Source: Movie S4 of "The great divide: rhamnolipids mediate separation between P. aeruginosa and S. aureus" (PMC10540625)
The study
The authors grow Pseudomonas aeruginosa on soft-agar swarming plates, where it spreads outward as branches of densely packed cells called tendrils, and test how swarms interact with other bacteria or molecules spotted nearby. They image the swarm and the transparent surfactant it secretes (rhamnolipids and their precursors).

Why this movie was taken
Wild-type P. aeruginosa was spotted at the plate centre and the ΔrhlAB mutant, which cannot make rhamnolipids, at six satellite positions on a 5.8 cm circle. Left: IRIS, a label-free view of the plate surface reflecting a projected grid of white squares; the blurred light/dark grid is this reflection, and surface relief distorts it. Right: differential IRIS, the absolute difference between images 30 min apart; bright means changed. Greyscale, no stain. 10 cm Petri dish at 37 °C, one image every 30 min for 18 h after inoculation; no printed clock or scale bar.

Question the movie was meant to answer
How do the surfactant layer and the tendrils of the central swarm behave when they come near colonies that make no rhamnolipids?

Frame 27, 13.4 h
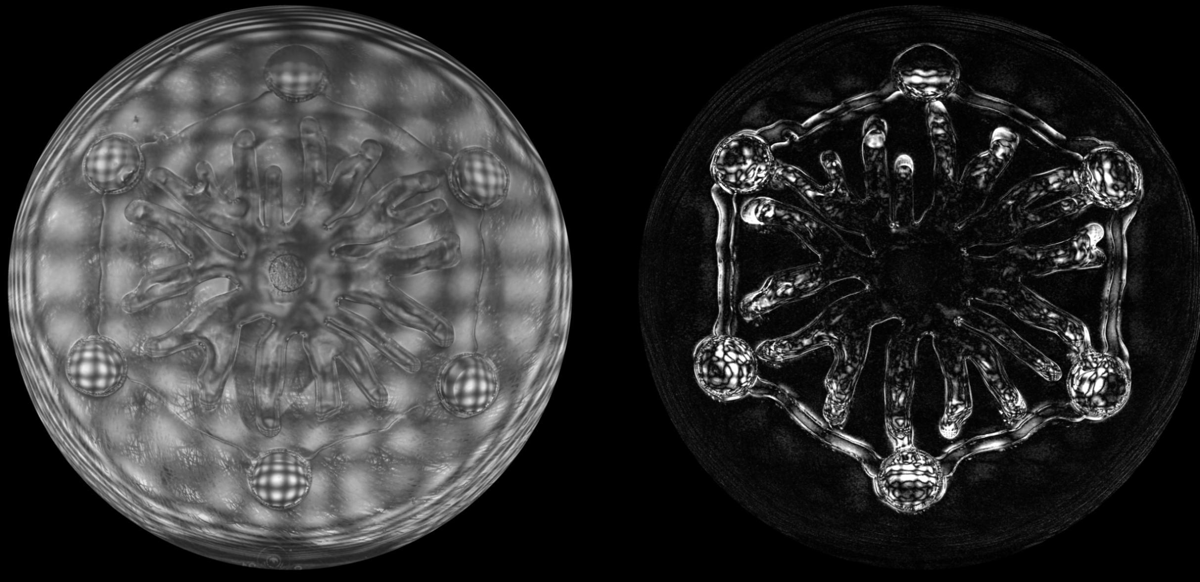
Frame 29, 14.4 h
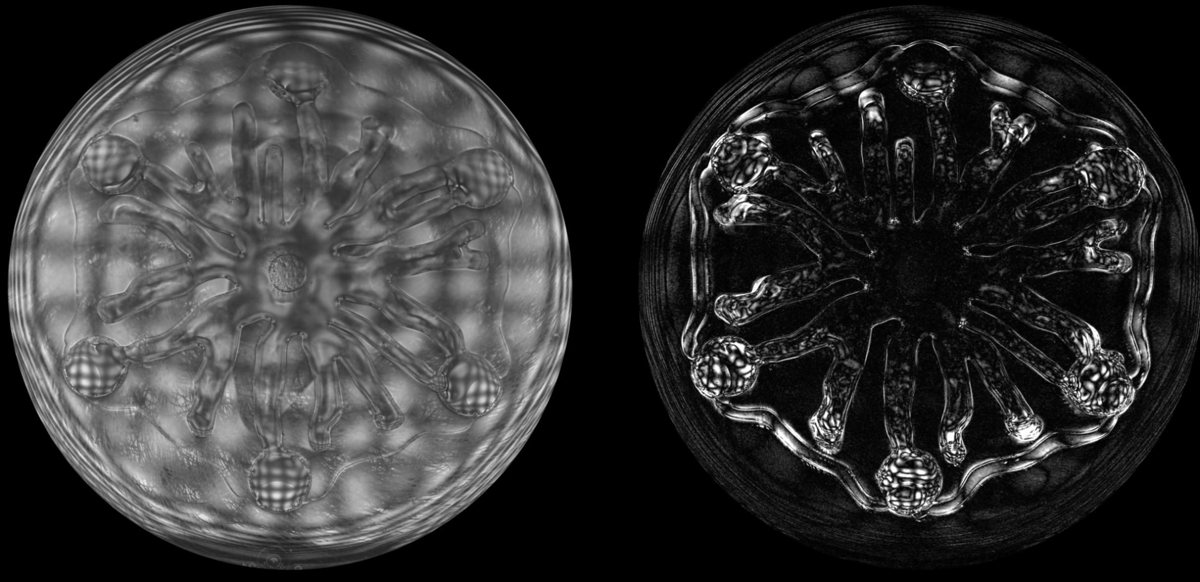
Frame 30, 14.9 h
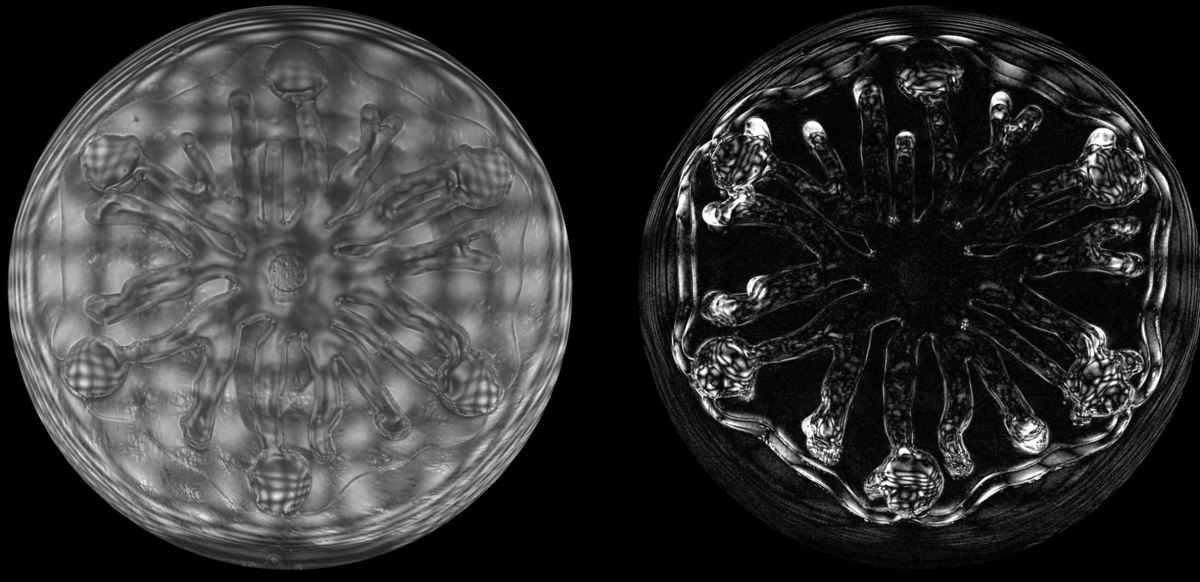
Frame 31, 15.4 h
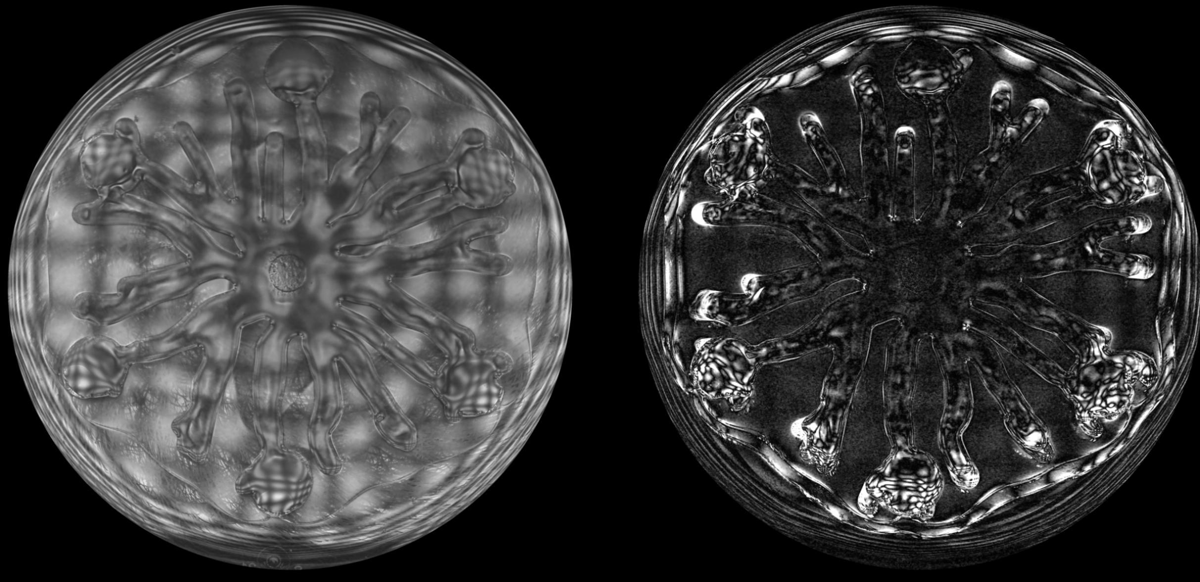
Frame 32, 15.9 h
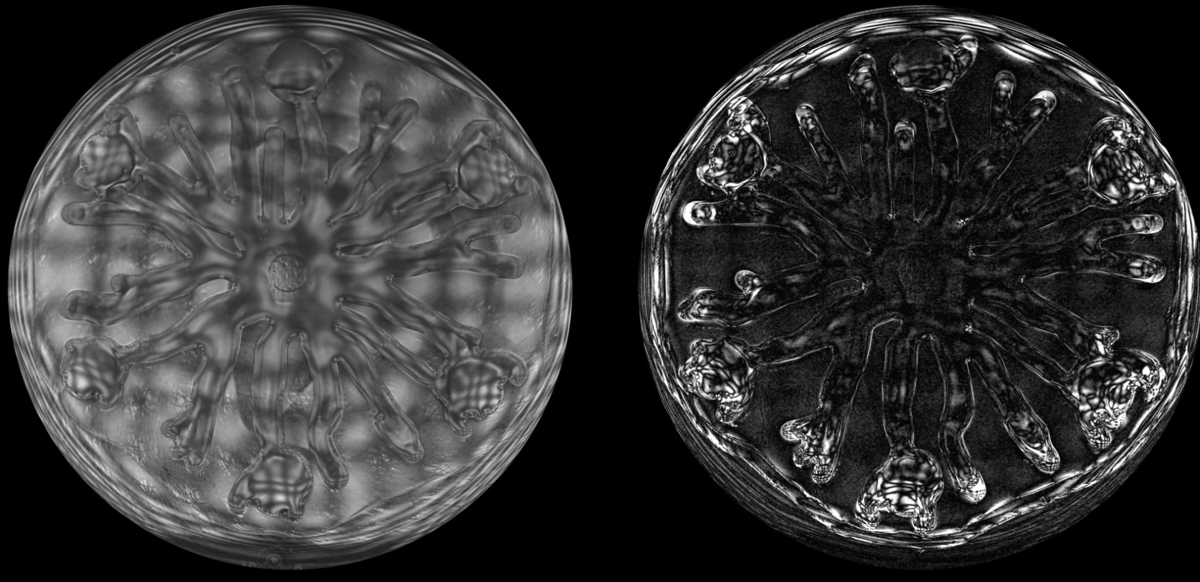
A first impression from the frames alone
Lobes at the mutants follow tendril arrival more closely than film contact. Seen: film reaches all six mutants by about 12.9 h and reshapes the domes, yet outlines hold. Bumps appear only from about 14.9 h, after tendrils have joined the colonies, and all six carry lobes by about 15.9 h. Established: rhlAB mutants can often spread when surfactant is supplied. Inference: wetting by the film was apparently not enough, or acted slowly. Delivery of wild-type cells, thicker fluid or a higher surfactant dose by the tendril may be the trigger. If mutant cells do join, this is short-range social rescue that needs physical joining of swarms; if they do not, the mutant is simply overrun.

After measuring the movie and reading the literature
Lobes at mutant colonies: trigger cannot be separated
All six surfactant-less mutant colonies on one plate sprouted lobes about an hour after wild-type branches joined them, but all six branches joined in the same 30-minute interval while surfactant was still reaching the lobe sites, so the movie cannot show what triggered the lobes or whose cells are in them.

The tests that would decide this finding cannot be run on this movie: none of the six mutant colonies was wetted by film but left unjoined, all six tendrils joined in the same 30-minute interval, and neither strain is labelled.

What is seen is a staged change of the rhamnolipid-less mounds. The surfactant film touches all six at 12.3-12.9 h, tendrils are first seen joined to all six at 13.9 h, bumps begin at about 14.9-15.4 h, and six of six carry lobes by 15.9 h. Mean delay is 1.3 h after the tendril and 2.6 h after first film contact. Scoring was by eye.

The claim that outlines hold under film alone needs correcting. All six colonies were already widening. With film, the inner rim slows in five of six, and the interior surface is disturbed most strongly before the junction in six of six. Flanks bulge before the junction is visible in three of six only; these bulges ride the film edge and may be menisci.

The causal reading is untested. Tendrils always trail the film, so any late event follows tendrils more closely. The film took until about 15-16 h to close behind the colonies, so lobe sites were being wetted while the tendril joined. The only variation available, first film contact, leans against the title without being significant (r = 0.80, n = 6, p = 0.083).

Lobe identity is also untested, and the shapes disagree. In three colonies a smooth arm runs along the flank, continuous with the tendril, as expected of wild-type cells passing an obstacle. In the other three, lobes begin as steep bulges of the mound edge, suggesting displaced mutant material. A mixed outflow is my inference. Pure rerouting would need flow faster than free tendril tips, roughly 16-30 against 10 px/frame, which counts against it without excluding it.

None of four other movies, with PDMS, tobramycin-treated cells, PQS or S. aureus, shows such lobes, but each satellite deflects film or lacks normally growing P. aeruginosa, so none isolates the trigger.

The source paper reports that surfactant merges first and tendrils then enter. Figure 1C shows the lobed endpoint on both untreated rhamnolipid-null plates, not discussed in the passages I read. Outside it, the nearest paper opened shows B. cenocepacia swarming on PA14 rhamnolipid and carrying non-motile PA14. What is left as new is lobe timing on one plate: a real detail of a familiar kind. Strain labels, faster imaging and film-only satellites would decide.

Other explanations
Lobe identity and trigger are separate questions, so these overlap and do not sum to 100%.
A. Slow film rescue, mutant cells mobilised by surfactant after 2-3 h. For: interior change starts with film in 6 of 6; onset order leans to film contact (r 0.80, p 0.083); another non-swarming species spreads with added rhamnolipid. Against: lobes appear only after joining in 6 of 6, and no wetted, unjoined colony exists. About 30%.
B. Local wetting or film closure sets onset. For: the film line reaches lobe sites about f27-30 and closes f30-32, as close to lobe onset as the tendril is. Against: nothing measured separates it. About 25%.
C. Overrun: lobes are wild-type tendrils rerouted round an obstacle. For: continuous arms in 3 of 6, persisting core, forked free tendrils on the same plate. Against: steep mound-rim bulges in 3 of 6; the path, about 47-63 px of rim in 2-3 frames, needs 16-30 px/frame against about 10 for free tips (read by eye). Faster local flow is not excluded. About 40%.
D. Artefact of grid distortion or display. Against: outlines change in the raw panel, and Figure 1C shows the lobes by ordinary scanner. Under 3%.

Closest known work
Nearest: PMC10540625 (opened; source). Same experiment and order film, then tendril, with the lobed endpoint visible but uncommented in the passages read. Left as new: only the lobe timing and the film-associated rim and interior changes, in one movie.
Nearest outside it: PMC9429929 (opened, passages). B. cenocepacia, not swarming alone on that medium, swarms with added rhamnolipid or mixed with PA14 ΔfliC, not with PA14 rhlA-; the non-motile PA14 hitchhikes. Same kind: shared surfactant rescues spreading and cells are carried. Differs: other species, mixed inocula, no meeting of separate colonies.
PMC3779802 (opened, passages): inducible-rhlAB PA14 in swarming competitions; rhamnolipid as cooperative trait; no colony encounter.
PMC10327653 (opened, passages): surfactant flow and tendrils; no ΔrhlAB encounter in the passages returned.
PMC10540860 (opened, passages): swarming review; nothing on this encounter in the passages returned.
PMC8821651 (abstract opening only, not opened): rhamnolipid cooperation in structured colonies.

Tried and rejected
Regressing lobe onset on tendril contact: impossible, 6 of 6 at f28. Correlating with film contact: r 0.80, p 0.083, not significant. Automated rim tracking: clean to f25, noisy after f27, failed at the bottom colony; so flank bulging before the junction is claimed for 3 of 6 only. Distal-annulus differential as an objective lobe detector: rejected, because film front and tendrils also light it and display scale may differ between movies; S. aureus values near 100 at f26-27 come with a whole-panel brightening seen at f26. Wetted but unjoined ΔrhlAB satellite: 0 of 6. Controls do not test the trigger: tobramycin satellites are growth-inhibited; PDMS, PQS and S. aureus deflect film. The PQS movie was viewed only, not measured.

